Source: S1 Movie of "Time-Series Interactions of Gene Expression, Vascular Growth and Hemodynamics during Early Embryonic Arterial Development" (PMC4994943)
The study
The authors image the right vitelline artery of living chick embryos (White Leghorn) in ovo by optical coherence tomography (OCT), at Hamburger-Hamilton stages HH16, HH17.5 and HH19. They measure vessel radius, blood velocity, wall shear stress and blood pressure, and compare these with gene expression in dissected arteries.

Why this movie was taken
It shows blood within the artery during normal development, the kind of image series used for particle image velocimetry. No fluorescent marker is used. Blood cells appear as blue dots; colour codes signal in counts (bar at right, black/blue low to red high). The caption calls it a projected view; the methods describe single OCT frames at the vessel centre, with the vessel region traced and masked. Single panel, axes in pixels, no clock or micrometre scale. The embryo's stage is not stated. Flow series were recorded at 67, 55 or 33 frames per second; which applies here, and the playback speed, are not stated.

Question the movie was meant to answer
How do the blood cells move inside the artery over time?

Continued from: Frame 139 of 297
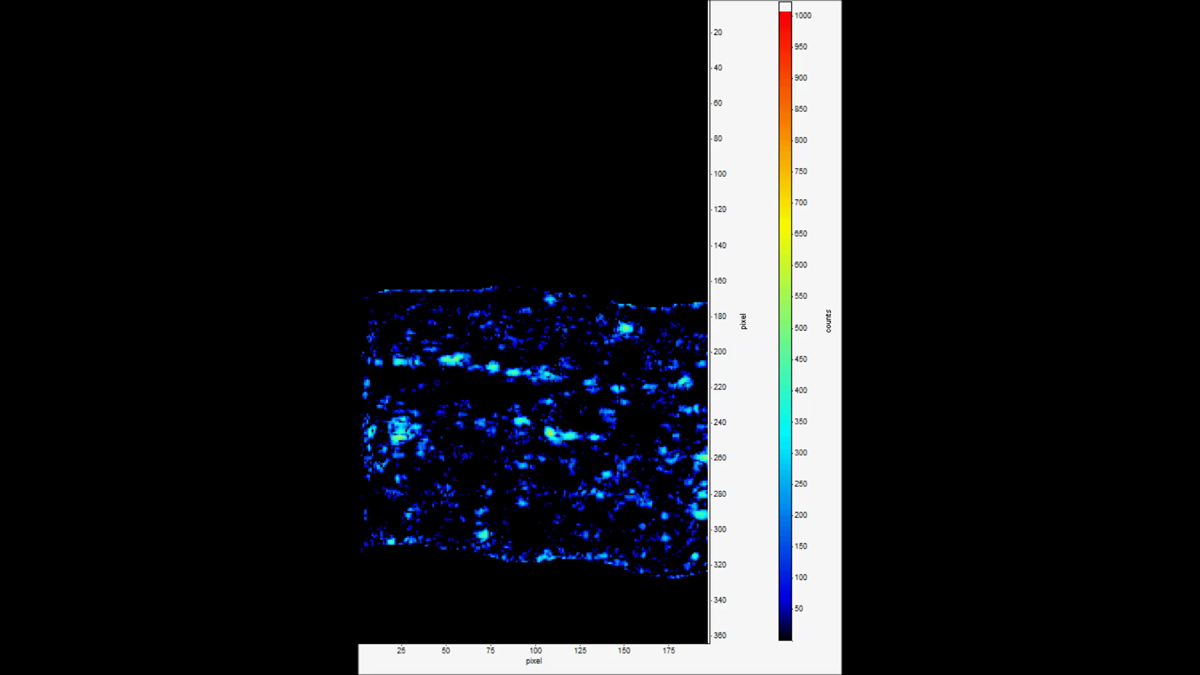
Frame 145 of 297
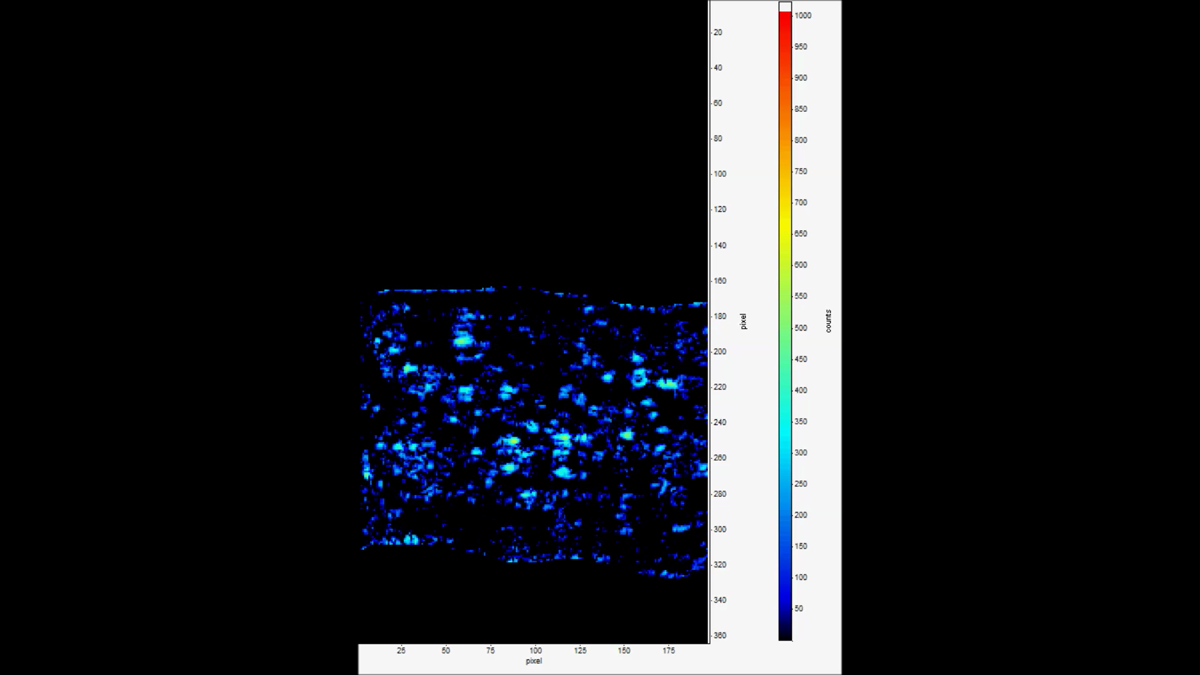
The artery remains in its fast phase, carrying away the loose file of cells in the upper lumen within three frames. Neither that file nor the plasma band beneath it can be recognised at frame 142, so whether shear had drawn the cells into line cannot be tested. The core cells turn over again by frame 145.

A strong scatterer in the upper lumen near one end of the traced segment has a similar-looking successor almost in place at frame 145. Its neighbours at that depth do not keep their arrangement, so a different cell arriving is likelier than local stalling. At the lower wall, one patch shifts only about two pixels from 139 to 142, then fades. This could be a slow near-wall cell, as sheared flow would allow, or signal from the wall edge.

By frame 145 the core holds more separate clusters, while the lower lumen is cell-poor. A denser parcel is probably passing; similar spots at frame 58 were weak evidence for slowing.

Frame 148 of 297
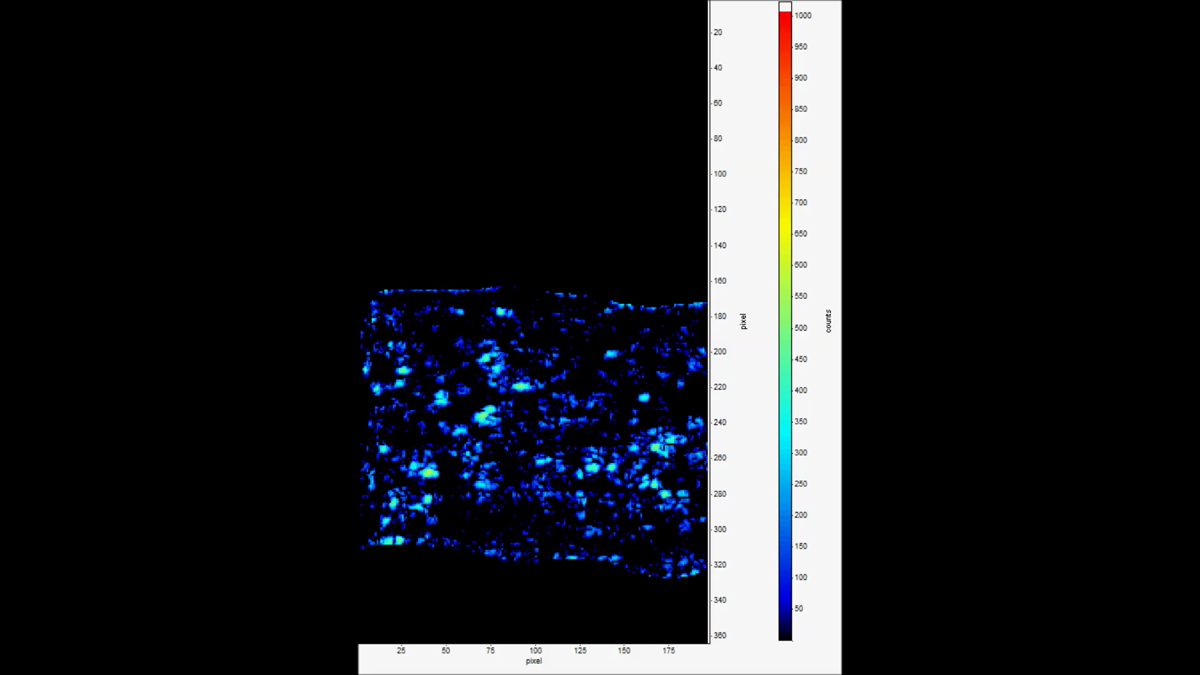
The artery is still in its fast phase, and the denser group of cells in the core at frame 145 is broken up or swept away within three frames. Its paired clusters have no secure match at frame 148. Strong scatterers now lie at different depths, some higher in the core and others deeper toward both ends of the segment. That fits the passing-parcel reading better than slowing, because no neighbouring cells keep their arrangement or share a small displacement, as they did when the earlier pulse waned.

The strong upper-lumen scatterer is also gone from its place, which supports my view that its near-stationary look was a chance replacement. New cells partly fill the cell-poor lower lumen, mainly toward one end. Beside them, a patch at the lower wall may have shifted about 10 pixels along the vessel, as a slower near-wall cell would in sheared flow, but flickering signal from the wall edge could look the same. Wall shear stress is probably still high, though it cannot be measured from this interval.

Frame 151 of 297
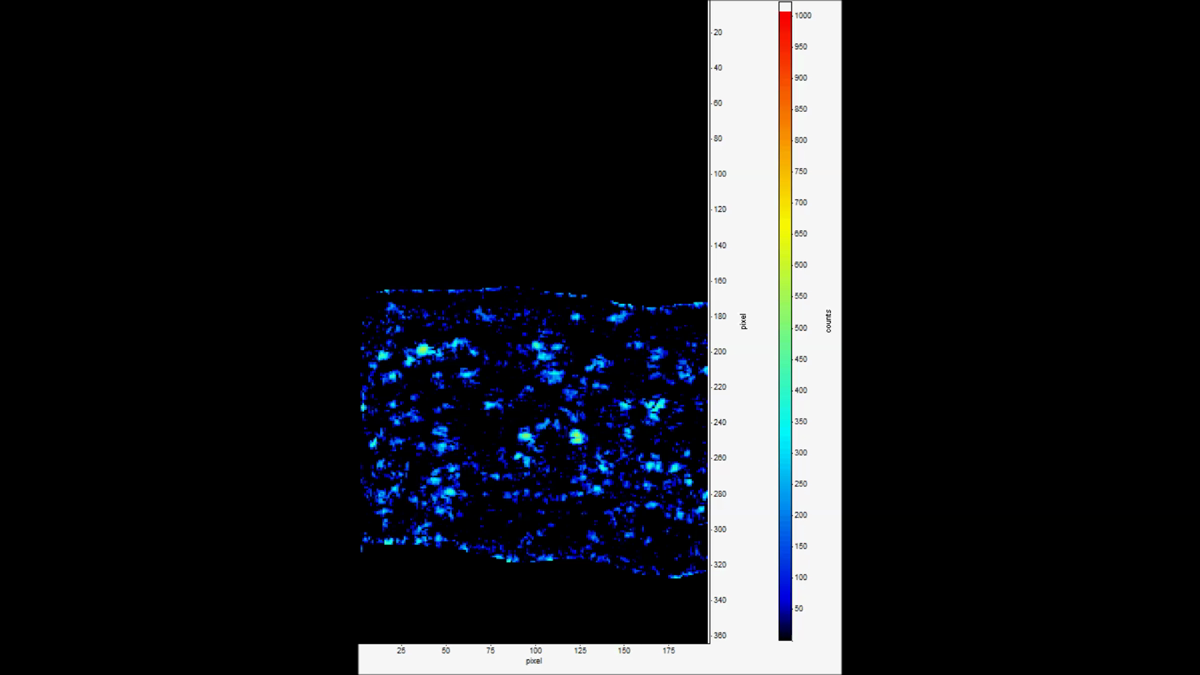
The artery's blood is slowing from the peak of the pulse, although its visible cells still look largely replaced from one image to the next. In the upper lumen, a loose oblique group seen at frame 148 reappears at 151 about 15% of the visible segment farther along the vessel, in the surge's direction. The rest of the population agrees: the core fits a shift of nearly a fifth of the segment, and the lower lumen perhaps 12%. The larger step in the core fits a sheared flow, with wall shear stress still substantial. The strong core scatterers cannot be matched one by one, so some cells have probably entered or left the thin section sideways.

At the lower wall, the patch I suggested might be a slow cell at frame 148 now looks weaker but almost unmoved. That favours static signal from the wall edge, so I withdraw it as support for a slow near-wall layer.

After the first surge, a shared forward shift became readable about 25 to 30 frames after its onset. This surge is at the same age, which fits a similar pulse.

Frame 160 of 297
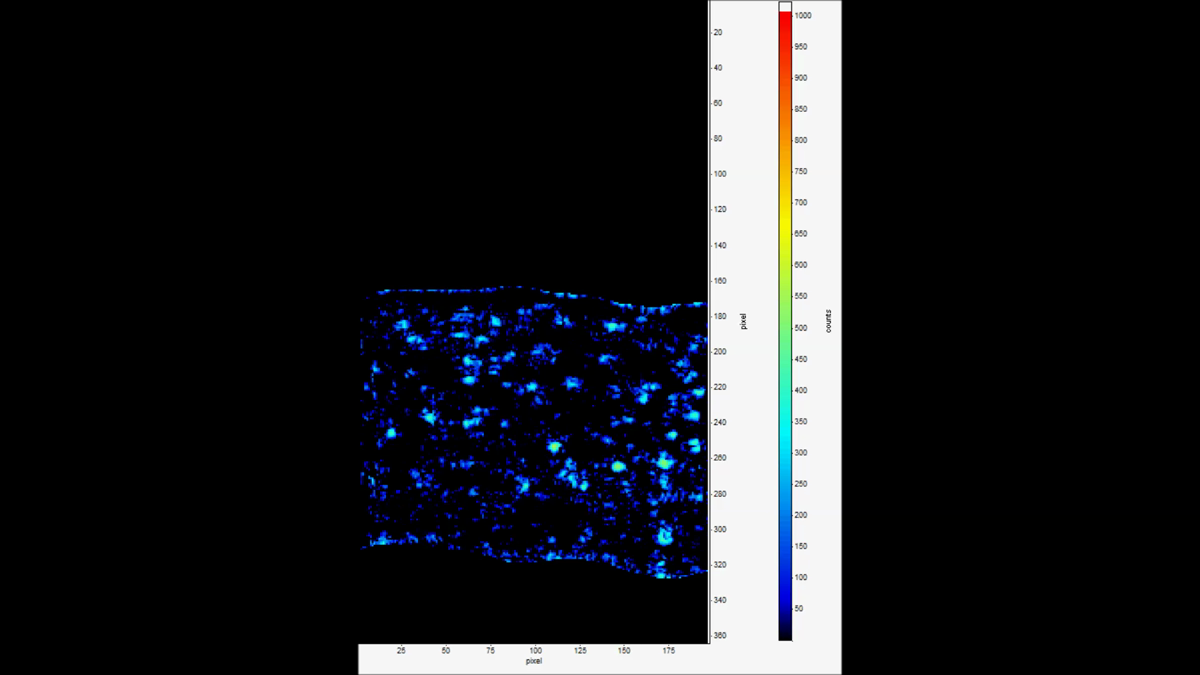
The second pulse is waning, with the artery's blood slowing steadily and more of its cells becoming followable. Many single cells are still hard to match up to frame 157, but the population shifts forward together, by about 12% of the visible segment to 154 and 9% to 157. From 157 to 160 two strong scatterers deep in the lumen keep their spacing and advance about 7%. A fainter cluster nearby and several upper-core cells move with them.

One cell just beneath the upper wall can tentatively be traced from frame 151, taking smaller steps than the core as it follows the wall's contour. This is better evidence for slower near-wall flow than the patch I withdrew. The layer above the lower wall also lags the core. The endothelium still feels a velocity gradient, while shear stress is falling.

Near the lower wall, a strong scatterer at frame 160 would need too large a shift from its likeliest predecessor, so it probably entered the section sideways. Cells can be followed again about 33 frames after this surge began, much like the earlier pulse.

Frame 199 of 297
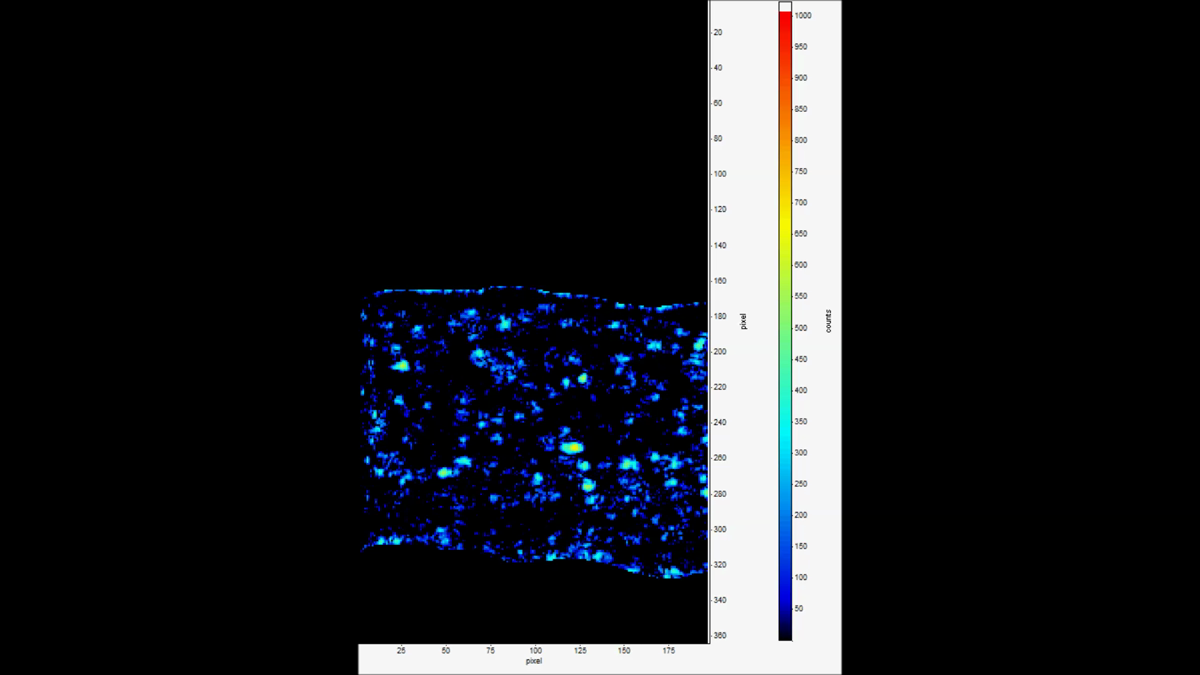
The artery's flow coasts to a stop and reverses again, so backflow now looks like a recurring phase of its cycle. A deep cluster slows to almost nothing by frame 179, pauses, then retreats barely at all by 186 and progressively faster to 193 and 199. The whole lumen shares this. In the final steps core cells retreat about 4% of the visible segment per image and cells near the upper wall about half as much, so shear on the endothelium has probably reversed.

Many cells retrace their paths: the arrangement at frame 193 closely reproduces that at 167, and deep scatterers at 199 lie near their places at 160. This suggests largely laminar, little-mixed flow, and that few cells cross the section during this slower spell.

Diastolic pressure loss, elastic recoil or wave reflection could drive this; regurgitation through the heart is also possible. The turnarounds near frames 88 and 180 are about 90 frames apart, the same spacing as the two surge onsets, so the beat looks regular.

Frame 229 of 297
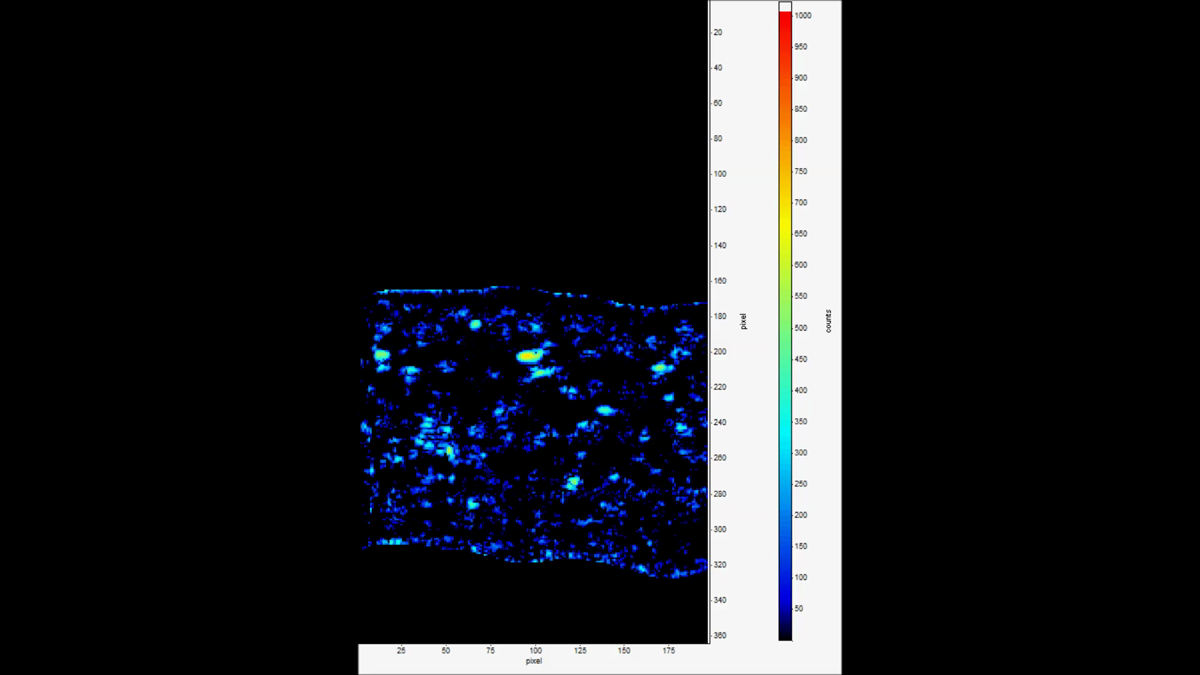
The blood finishes its backflow, turns around and surges again, probably with the next heartbeat's pulse. Core cells keep retreating between frames 199 and 204, about one and a half times as far as cells near the upper wall. A loose column of cells backs up to frame 209 and more slowly to 214, then advances by 219. Two deep scatterers tentatively follow the same course.

The turn falls close to frame 213, and the upstroke is abrupt: the core advances about 5% of the visible segment in the first image after 214 and roughly 15% in the next. By 224 and 229 the population is replaced beyond matching, as in earlier fast phases. The endothelium has therefore probably gone from reversed shear through near zero to strong shear of the opposite sign.

This is the third onset, after those near frames 32 and 122, so the beat repeats about every 90 frames, or 30 recorded images. Such regularity is what a steadily beating heart would impose, and it makes chance drift or movement of the embryo an unlikely cause of the reversals.

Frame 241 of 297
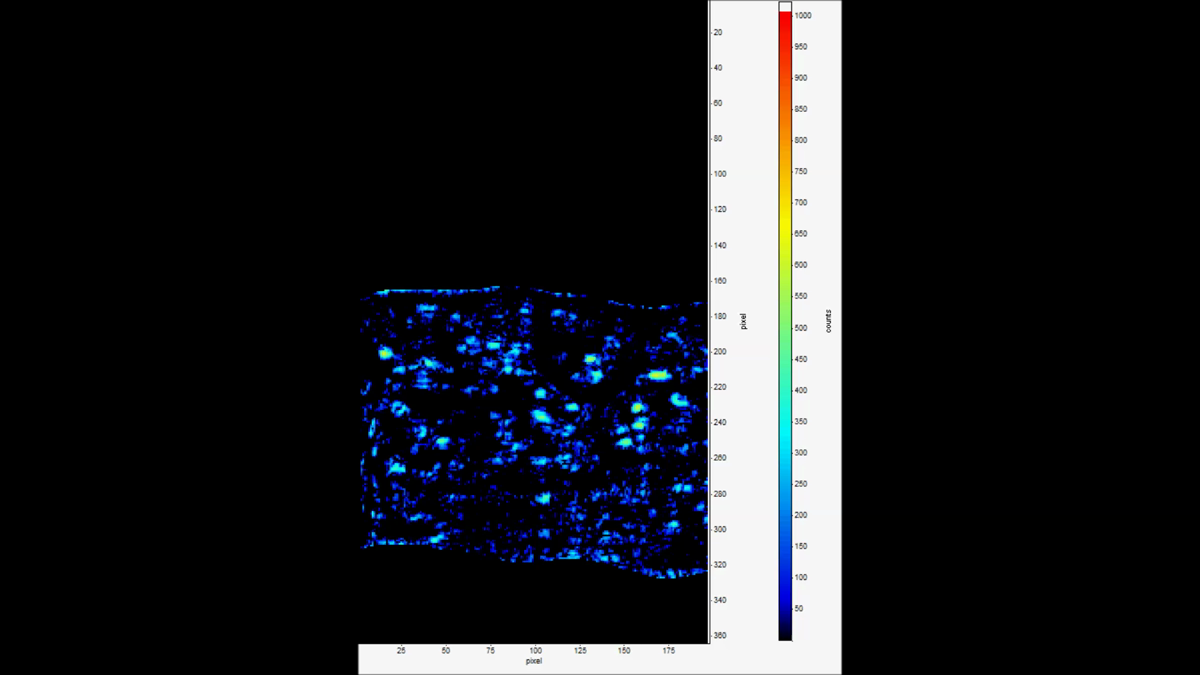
The artery remains in the fast phase of the third surge, though by the end of this interval its blood is probably coming off the peak. Single cells are still exchanged between successive images. The paired core scatterers at frame 239 are an example: one has a possible successor close by at 241, but its partner has none, so this is probably a chance match. The population as a whole is more informative. Its core fits a forward shift of about a third of the visible segment per image near 235–238, falling to about a fifth by 241. The upper lumen seems to move less, as sheared flow would give, so wall shear stress is probably still high.

A scatterer in the upper lumen at one end keeps reappearing within a short distance while its neighbours turn over. It may be edge signal rather than a stalled cell, though successive cells on one streamline remain possible.

By frame 241 the cells form larger, more separate spots, as at frames 58 and 145, all some 20 to 30 frames after a surge began. That recurrence suggests that slowing flow blurs the OCT signal less, but similar spots at frame 49 weaken this, and a dense parcel could be passing.

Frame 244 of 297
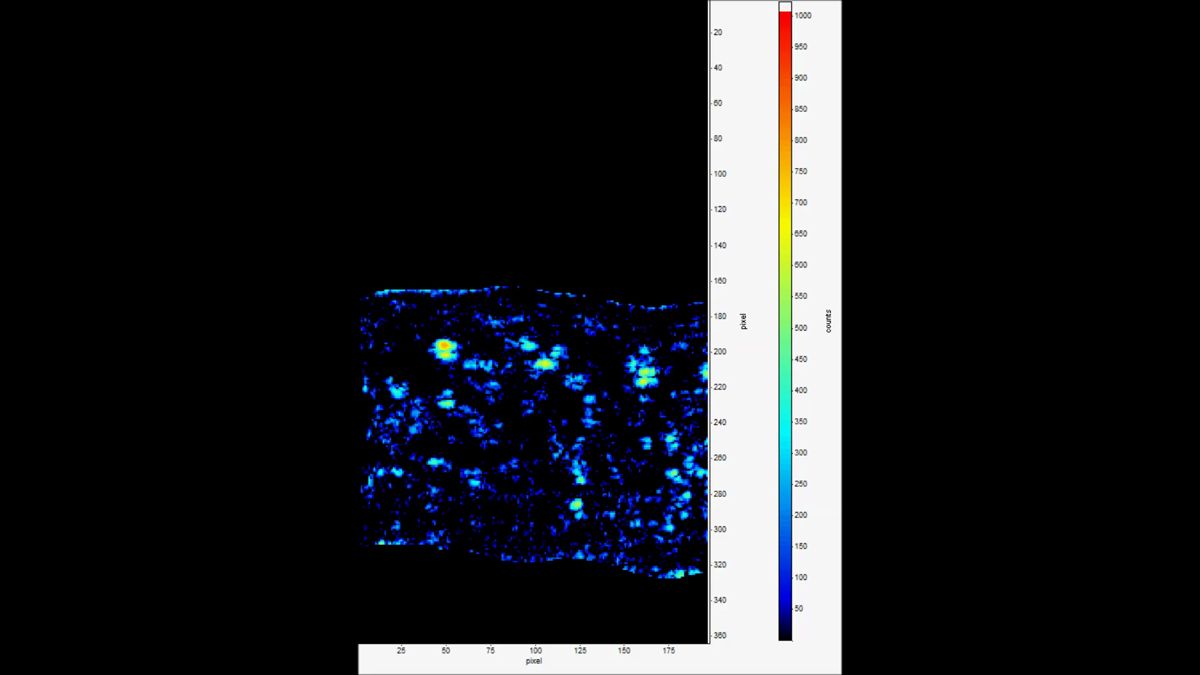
The artery's blood has come off the peak, because its cells share a readable displacement about 30 frames after the third surge began. Several clusters in the upper lumen and core have successors shifted about 15% of the visible segment the same way along the vessel, including two stacked core cells that keep most of their spacing though they fade. Cells in the upper and lower lumen move less, about 10%. Slower cells nearer both walls fit sheared flow, with wall shear stress still substantial.

Single matches remain weak: the shift is close to the typical spacing between cells, and one strong upper-lumen scatterer also has a candidate almost in place. It is the agreement of the whole population, at a smaller shift than in the step before, that makes slowing convincing.

The exceptionally strong pair in the upper lumen probably reflects cells overlapping or crossing the section centrally.

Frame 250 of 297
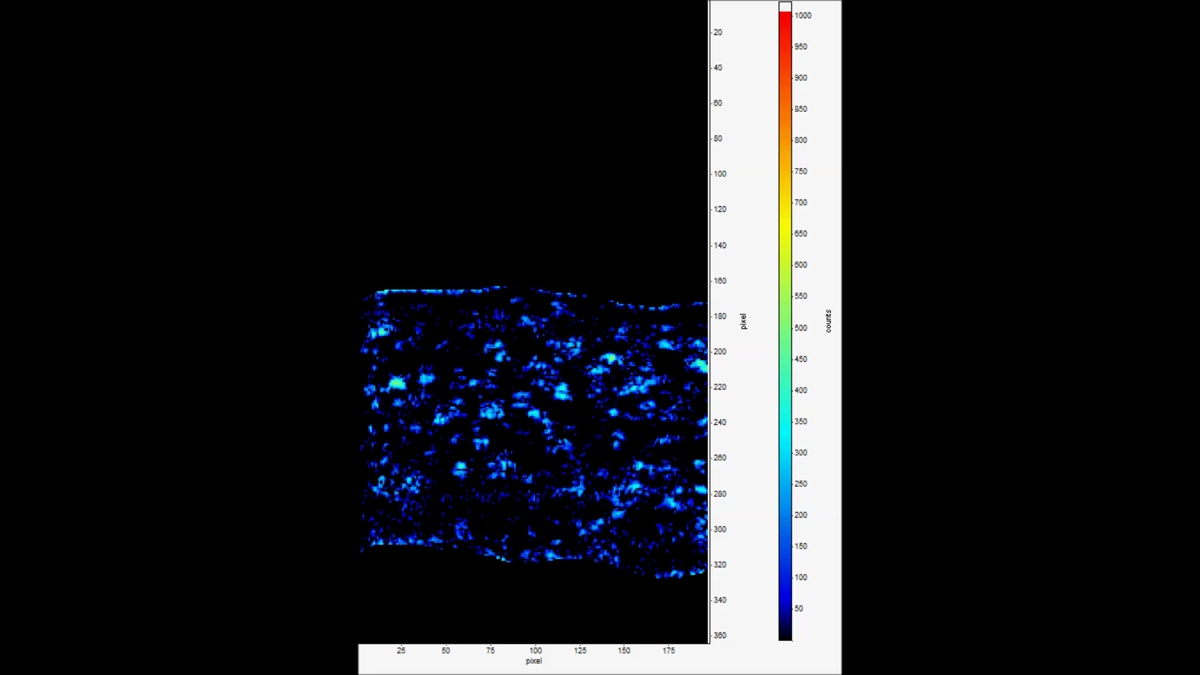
The blood is slowing after the third surge, because neighbouring cells can once more be followed as a group. From frame 244 to 247, about ten clusters in the upper lumen, core and lower lumen move the same way along the vessel, mostly 12–19 pixels. To frame 250, most that remain traceable advance about 12–16. The matches are firmer than those at frame 244 because several neighbours keep their arrangement, although some cells still have no successor.

A faint cluster just beneath the upper wall tentatively advances only about 7–8 pixels per step, supporting a velocity gradient at that endothelium. Shear stress there is probably falling but not negligible. The lowest layer remains unresolved.

The strong pair from frame 244 seems to weaken as it moves, so cells probably drift partly out of the thin section or lose overlap; a dim spot need not mean fast flow. Clear tracking returns about 30–34 frames after the inferred onset, much as after the previous surge, supporting a repeatable decay after each pulse.

